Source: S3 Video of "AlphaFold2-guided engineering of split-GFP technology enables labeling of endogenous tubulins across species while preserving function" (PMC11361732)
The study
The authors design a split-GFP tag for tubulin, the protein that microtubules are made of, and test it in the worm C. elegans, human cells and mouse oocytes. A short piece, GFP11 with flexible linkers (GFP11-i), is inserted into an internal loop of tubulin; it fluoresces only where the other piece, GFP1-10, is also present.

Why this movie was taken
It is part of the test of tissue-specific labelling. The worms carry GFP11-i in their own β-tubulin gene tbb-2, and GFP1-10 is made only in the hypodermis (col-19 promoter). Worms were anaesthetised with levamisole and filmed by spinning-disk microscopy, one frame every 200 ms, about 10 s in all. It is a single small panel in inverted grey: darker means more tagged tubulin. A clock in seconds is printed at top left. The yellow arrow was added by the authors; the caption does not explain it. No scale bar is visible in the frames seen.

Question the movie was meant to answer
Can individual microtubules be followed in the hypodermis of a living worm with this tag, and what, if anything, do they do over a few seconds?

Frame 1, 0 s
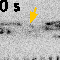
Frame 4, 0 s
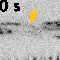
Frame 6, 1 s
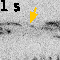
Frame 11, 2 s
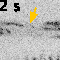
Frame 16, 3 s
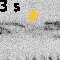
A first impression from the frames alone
A short polymer appears to travel ahead of the growing end, its rear fading while its front advances. Seen: the faint segment lies just past the arrow tip in frames 1-11. By frames 19-23 its near end has weakened, and its main signal lies farther along the same oblique path, reaching the lower strand. The inner end of that strand does not come out to meet it. Over about the first 4 s the thin filament's end also advances, so the clear break between the two stays roughly constant and closes only afterwards. Inference: a short free microtubule could be treadmilling or carried by a motor. Alternatively, the segment and thin filament could be parts of one sliding polymer with a dim stretch between them. A tilted polymer gradually changing focus is the main mundane explanation. Plus-end growth of the thin filament alone does not explain the loss at the segment's rear.

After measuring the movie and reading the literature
A short microtubule piece seems to shift forward
In one event in one movie of living worm skin, a faint short microtubule piece ahead of a growing microtubule loses its back end while signal gains at its front, but the movie cannot tell whether it travels, grows and shrinks, or partly leaves focus.

The tests that would settle this cannot be run here: there is no mark on the polymer, no z-stack and no end marker, and there is one event in one movie, absent from the two sister movies. What follows is therefore a description with ranked explanations.

The movie shows a thin microtubule growing across a gap in worm hypodermis. A faint segment lies ahead of it at x 30-35 in frames 1-13, with its signal farther right by frames 19-23. The rear falls from 58 to 33 and the front rises from 34 to 76. The rear drop is over three times the largest found at 672 clean positions; the only larger drops lie on a fading bright blob. The area just ahead stays flat, so the opposite strand is not growing back. A fixed rear with a growing front fits worse in all six settings tried, by 9-24 BIC units. The first reader's main point stands: growth of the left filament alone does not explain the rear loss.

Two details were wrong. The segment waits about 2.5-2.8 s before changing, and the break behind it narrows from about 10 to 5 px. Its rear also lies about 2 px off the filament's later track, so two polymers are likely.

Is it transport? Rigid movement after a pause has the lowest BIC in five of six settings, which speaks for sliding. But its lead over a fading piece with a growing front is small, and simulated rigid movement gives a much larger lead. With free ends, the front moves about 2.5 times as fast as the rear. Treadmilling also fits, but the front looks faster than published epidermal EB1 comets, and the two figure bars disagree on scale by about 30%.

My leading reading is a tilted microtubule partly leaving focus at its rear. Everything else in the field also dims by 6-23% between the same windows, including the left filament by 11%, which I had called steady. Yet the rear loses about 80% above haze, so shared fading is not enough, and the local tilt is assumed, not seen. I put this at 40%.

The authors' 'translocation' example is mostly sideways sweeping. Their polymerization kymograph runs through this segment without comment. Microtubule sliding is proposed in worm dendrites and shown in fly nurse cells. I found no report for single microtubules in worm hypodermis, in a limited search. What remains is a lead for z-stacks and a photoconverted mark.

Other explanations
1) Treadmilling-like turnover, front growing and rear shrinking, about 22%. For: independent ends fit nearly best, best in 1 of 6 settings. Against: no lattice mark; front 0.6-0.8 um/s exceeds epidermal EB1 comets (0.26 +/- 0.10 um/s).
2) Motor-driven sliding of a short microtubule, about 22%. For: rigid move after a pause has the lowest BIC in 5 of 6 settings (0.56 px/frame, about 0.45-0.6 um/s). Against: its lead is far smaller than simulated rigid motion gives; front and rear speeds differ; summed segment signal is not constant (219, 175, 91, 134, 164, 124, 218, 250, 213, 277 per 3-frame block; the last blocks may include the strand and filament).
3) Segment and filament are parts of one sliding polymer with a dim stretch, about 8%. Against: gap nearly halves, sideways offset, filament end advances before the segment.
4) Growth from a fixed rear, or outgrowth or retraction of the opposite strand, about 6%. Against: fixed rear worse in 6 of 6 settings by 9-24; strand outgrowth 34 worse in one setting.
5) Noise, drift or compression, about 2%. Against: clean-position null. A sideways swing of the rear onto the filament line is unsupported: that line stays 19-31 at x 30-32 in frames 17-24.

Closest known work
Nearest: PMC11361732 (source, opened), which plots this event as polymerization; left over is only the rear loss with front gain, unexplained.
PMC7043892 (opened, passages): same tissue, EB1 comets 0.26 um/s and TBB-2::GFP; passages seen report no moving free pieces.
PMC4608005 (opened, passages): larval epidermis, GFP::beta-tubulin and EB1; no treadmilling or sliding of single pieces in passages seen.
PMC7755398 (opened, passages): new hypodermal microtubules largely grow along existing bundles, resembling the front joining the strand.
PMC3591006 (opened, passages): kinesin-1 proposed to slide microtubules in worm dendrites; another cell, indirect evidence.
PMC8896832 (opened, passages): dynein moves microtubules in fly nurse cells, about 140 nm/s, with photoconversion; another animal, and with the lattice mark lacking here.
PMC10450741 (abstract only): KIF2A-driven microtubule treadmilling in vitro.

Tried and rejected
Duplicate frames and drift. Sideways swing. Fixed rear, strand outgrowth, constant-speed travel. First filament-end fit with too short a window failed and was replaced. Shared fading as full explanation of rear loss. Whole-field defocus judged by width and haze, though all structures dim by 6-23%. Repeat in S4 and S5; a coarse difference-map comparison of the three movies was uninformative. Ten searches gave no direct match for worm epidermis.

